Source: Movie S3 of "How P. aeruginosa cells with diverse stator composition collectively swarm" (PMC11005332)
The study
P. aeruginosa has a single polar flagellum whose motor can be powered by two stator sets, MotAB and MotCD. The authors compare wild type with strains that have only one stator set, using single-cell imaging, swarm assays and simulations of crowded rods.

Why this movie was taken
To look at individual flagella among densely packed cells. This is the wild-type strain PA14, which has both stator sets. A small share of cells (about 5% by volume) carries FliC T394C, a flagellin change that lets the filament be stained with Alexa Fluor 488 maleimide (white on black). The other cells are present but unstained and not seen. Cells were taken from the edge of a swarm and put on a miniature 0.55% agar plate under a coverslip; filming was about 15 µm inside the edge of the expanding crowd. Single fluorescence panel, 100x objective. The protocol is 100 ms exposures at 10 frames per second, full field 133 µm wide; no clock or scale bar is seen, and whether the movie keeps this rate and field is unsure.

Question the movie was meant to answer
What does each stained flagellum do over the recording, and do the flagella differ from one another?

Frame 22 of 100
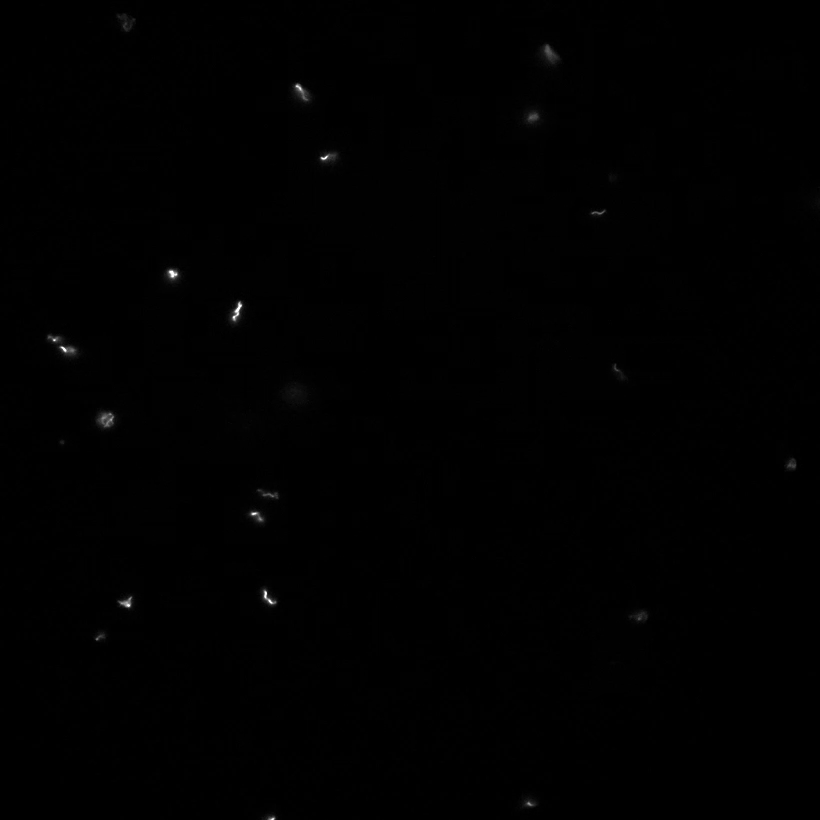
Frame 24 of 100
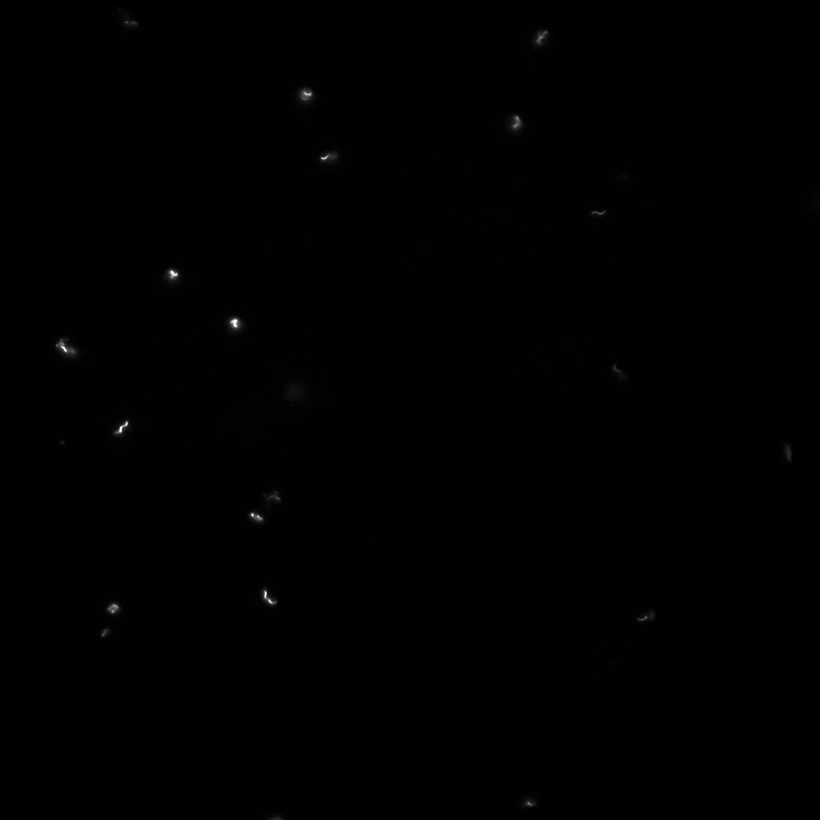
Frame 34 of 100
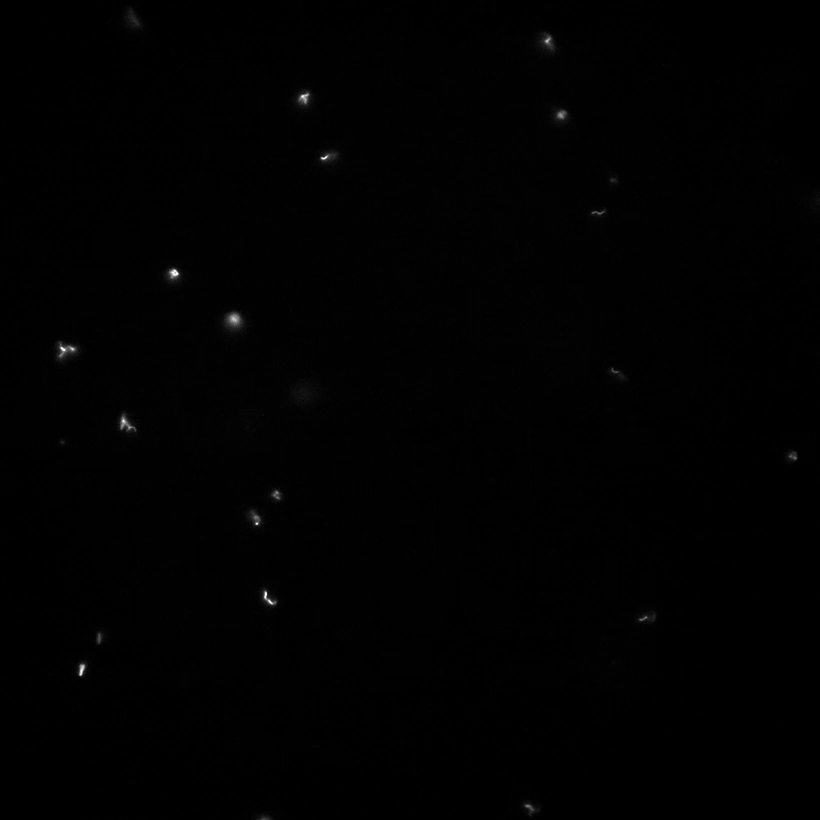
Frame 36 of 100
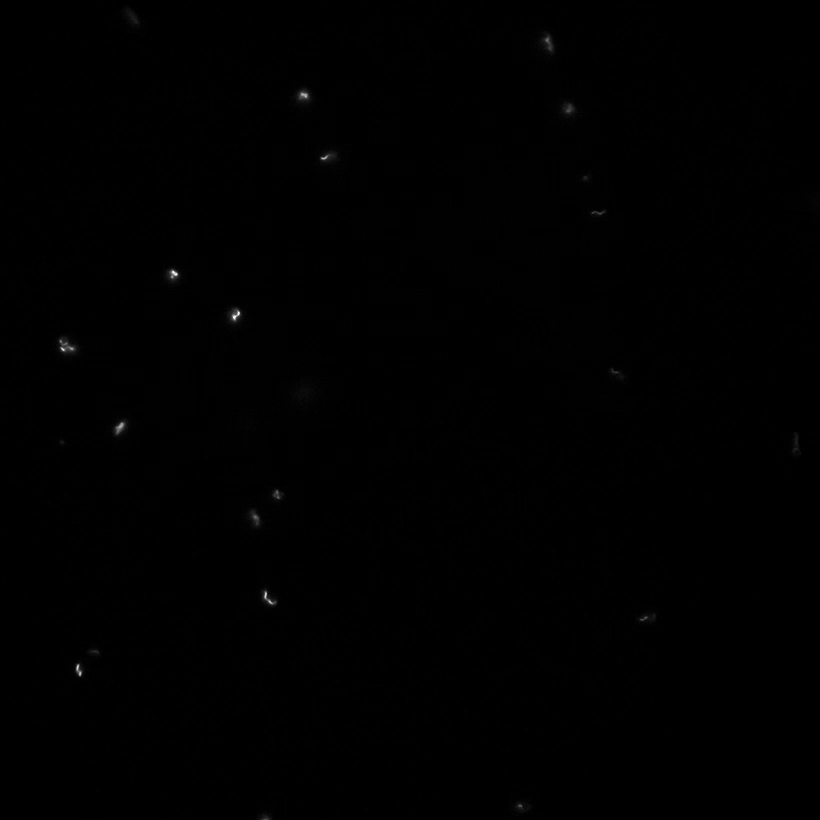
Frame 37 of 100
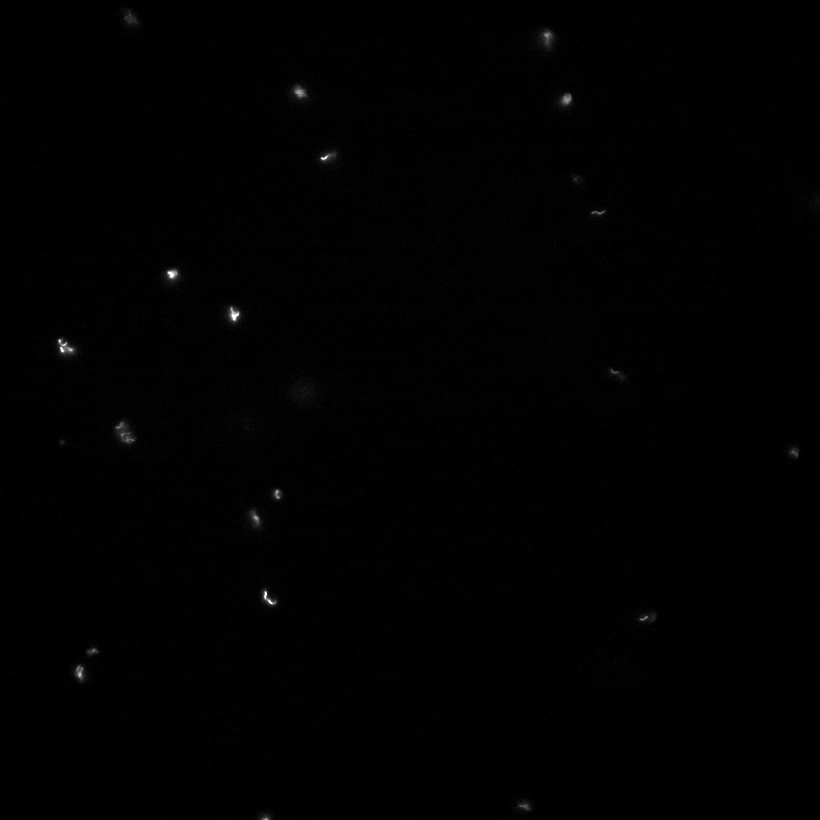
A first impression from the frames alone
Three-armed figures and broken rings about 3 µm across suggest a filament that pauses at a few angles within one exposure. Seen: the filament below the left-edge pair appears as a round mesh (frame 22), a forked three-armed form (frames 34, 54, 91, 97) and a hollow, angular ring about 3 µm wide (frame 71). The dim filament low in the crowd also makes a hollow broken ring at frame 49. These rings are about twice as wide as the compact 1.5 µm ring near the group's middle at frame 79. Inference: the whole filament probably swings or precesses around its base, stopping for tens of milliseconds at preferred directions, perhaps set by gaps between neighbours or by a flexible hook. The recurrence of forks in one cell and of rings in two suggests a repeatable mode rather than random smear. A cell carrying two or three stained filaments could also look forked.

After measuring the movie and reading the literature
Forked flagella: one filament blurred by its motion
In a dense bacterial swarm, forked or ring-shaped images of a moving stained flagellum fit best with one filament changing position during a single camera exposure, while pauses at set angles are not established.

Pseudomonas aeruginosa has one polar flagellum, and in a packed swarm it turns among touching neighbours. The first reader saw forks, a mesh and broken rings and inferred a filament that swings about its base and pauses at a few angles.

The shapes are real at all seven named frames. The two large rings are about 3.5 µm long, twice the compact C at frame 79.

The test the first reader asked for was made. Total light is the same in single-wave and fork frames of the main cell (13,206 ± 1,314 and 14,017 ± 965), and within 15% in 6 of 7 WT filaments, while the peak falls in 6 of 7. This is what one filament gives when it divides the exposure between places; it does not exclude two filaments that bundle and splay. Forks belong to motion: 75 of 952 frames in 11 moving filaments, 2 of 457 in 5 nearly still ones. They also occur in both single-stator movies, though in the delta-motCD movie 59 of 78 come from two long coiled filaments.

The pauses are not established. Smooth and oscillating motions, simulated in three dimensions, also produce shapes that my fork rule accepts. Real forks have a median sharpness of 0.15, below simulated rests (0.29-0.30) and near a sinusoidal swing (0.12). Five of the main cell's 12 forks, including frames 34, 54 and 71, are sharper than 90% of the sinusoidal swings, so short rests or turning points in some frames remain plausible. Defocus softens images and could hide more.

Preferred angles were not found in the main cell (36 frames, R 0.18). The dim filament keeps one long axis, as a slowly turning cell would. The base, the body and the neighbours are unseen, and the main filament moves a median 0.9 µm per frame, so turning of the whole cell is as good as swinging of the filament. Some compact shapes are probably coiled or wrapped filaments. Neighbour-frame blending is not supported, although 14 of 73 forks could be fitted that way.

The source paper scores flagella as active or inactive and does not describe these shapes in the text and figures opened. The nearest paper, PMC13188907, already shows a labelled filament of this species moving quickly between agar pores and being caught in them. What is left as new is the crowd setting, with motion seen only as blur. Filming at 200 fps or faster with the bodies stained would decide it.

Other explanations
1. Smooth or oscillating swing, no true stop (about 40%, inside the best explanation). For: median sharpness is nearest to it; 3D simulations of smooth motion trip the fork rule in 69-90 of 200, sinusoidal in 87-92, two rests in 99-116, three rests in 159-162, still in 0-2. Against: the 5 of 12 sharp forks.
2. Two or three filaments on one cell (10%). Equal light does not exclude it. Against: forks in 10 of 16 WT tracks of a normally singly flagellated species (established knowledge); one thin wave at frames 23-24. Number per cell was not measured.
3. Body-wrapped or coiled filament (8% as main cause; probably part of some meshes). For: coil with tail in S2, C at WT frame 79, wrapping named in the Methods. Against: ring 3.5 µm wide.
4. Frame blending or averaging (2%). Neighbour frames fit forks less well than other frames (median R2 0.71, n 73, against 0.87, n 863), but 14 of 73 forks can be fitted as a mixture of both neighbours. Averaging before export cannot be tested here.
5. Two cells meeting: happens in S1 frames 12-16; not supported for the main cell, by its constant light.

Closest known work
Nearest: PMC13188907 (opened in passages). P. aeruginosa FliC T394C in soft agar, 50 fps: the filament alternates between rapid movement between pores and temporary entrapment, the body confined. Same species, label and swinging filament. Left as new: only the setting, a dense swarm crowd, and multiple images in one exposure; here entrapment is not shown.
PMC5703839 (opened): singly flagellated Salmonella in agar, 193 fps; filament flips without rotating, locked hook proposed.
PMC7326100 (opened): jammed E. coli swarmers whose bundle rolls round the body over about 0.5 s; many flagella.
PMC5711944, PMC12820085 (search abstracts only): wrapping in other species.

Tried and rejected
My first simulation (one template, in-plane) suggested that smooth motion makes no arms; the wider one reversed this, so I dropped that argument. Pure rests as the general cause: not supported by median sharpness. Three preferred angles in the main cell: not found. The loose fork rule scored 0.48 in a nearly still defocused S1 filament; the strict rule still flags 4 of its 80 frames. In tracks (92,642) WT and (246,656) S1, steps were smaller around forks, and in S2 track (644,157) too. Step and fork fraction correlate only weakly (rho 0.41, 45 tracks). The first dim-ring size and flux were contaminated by a neighbour; size was redone, flux of that frame was not.

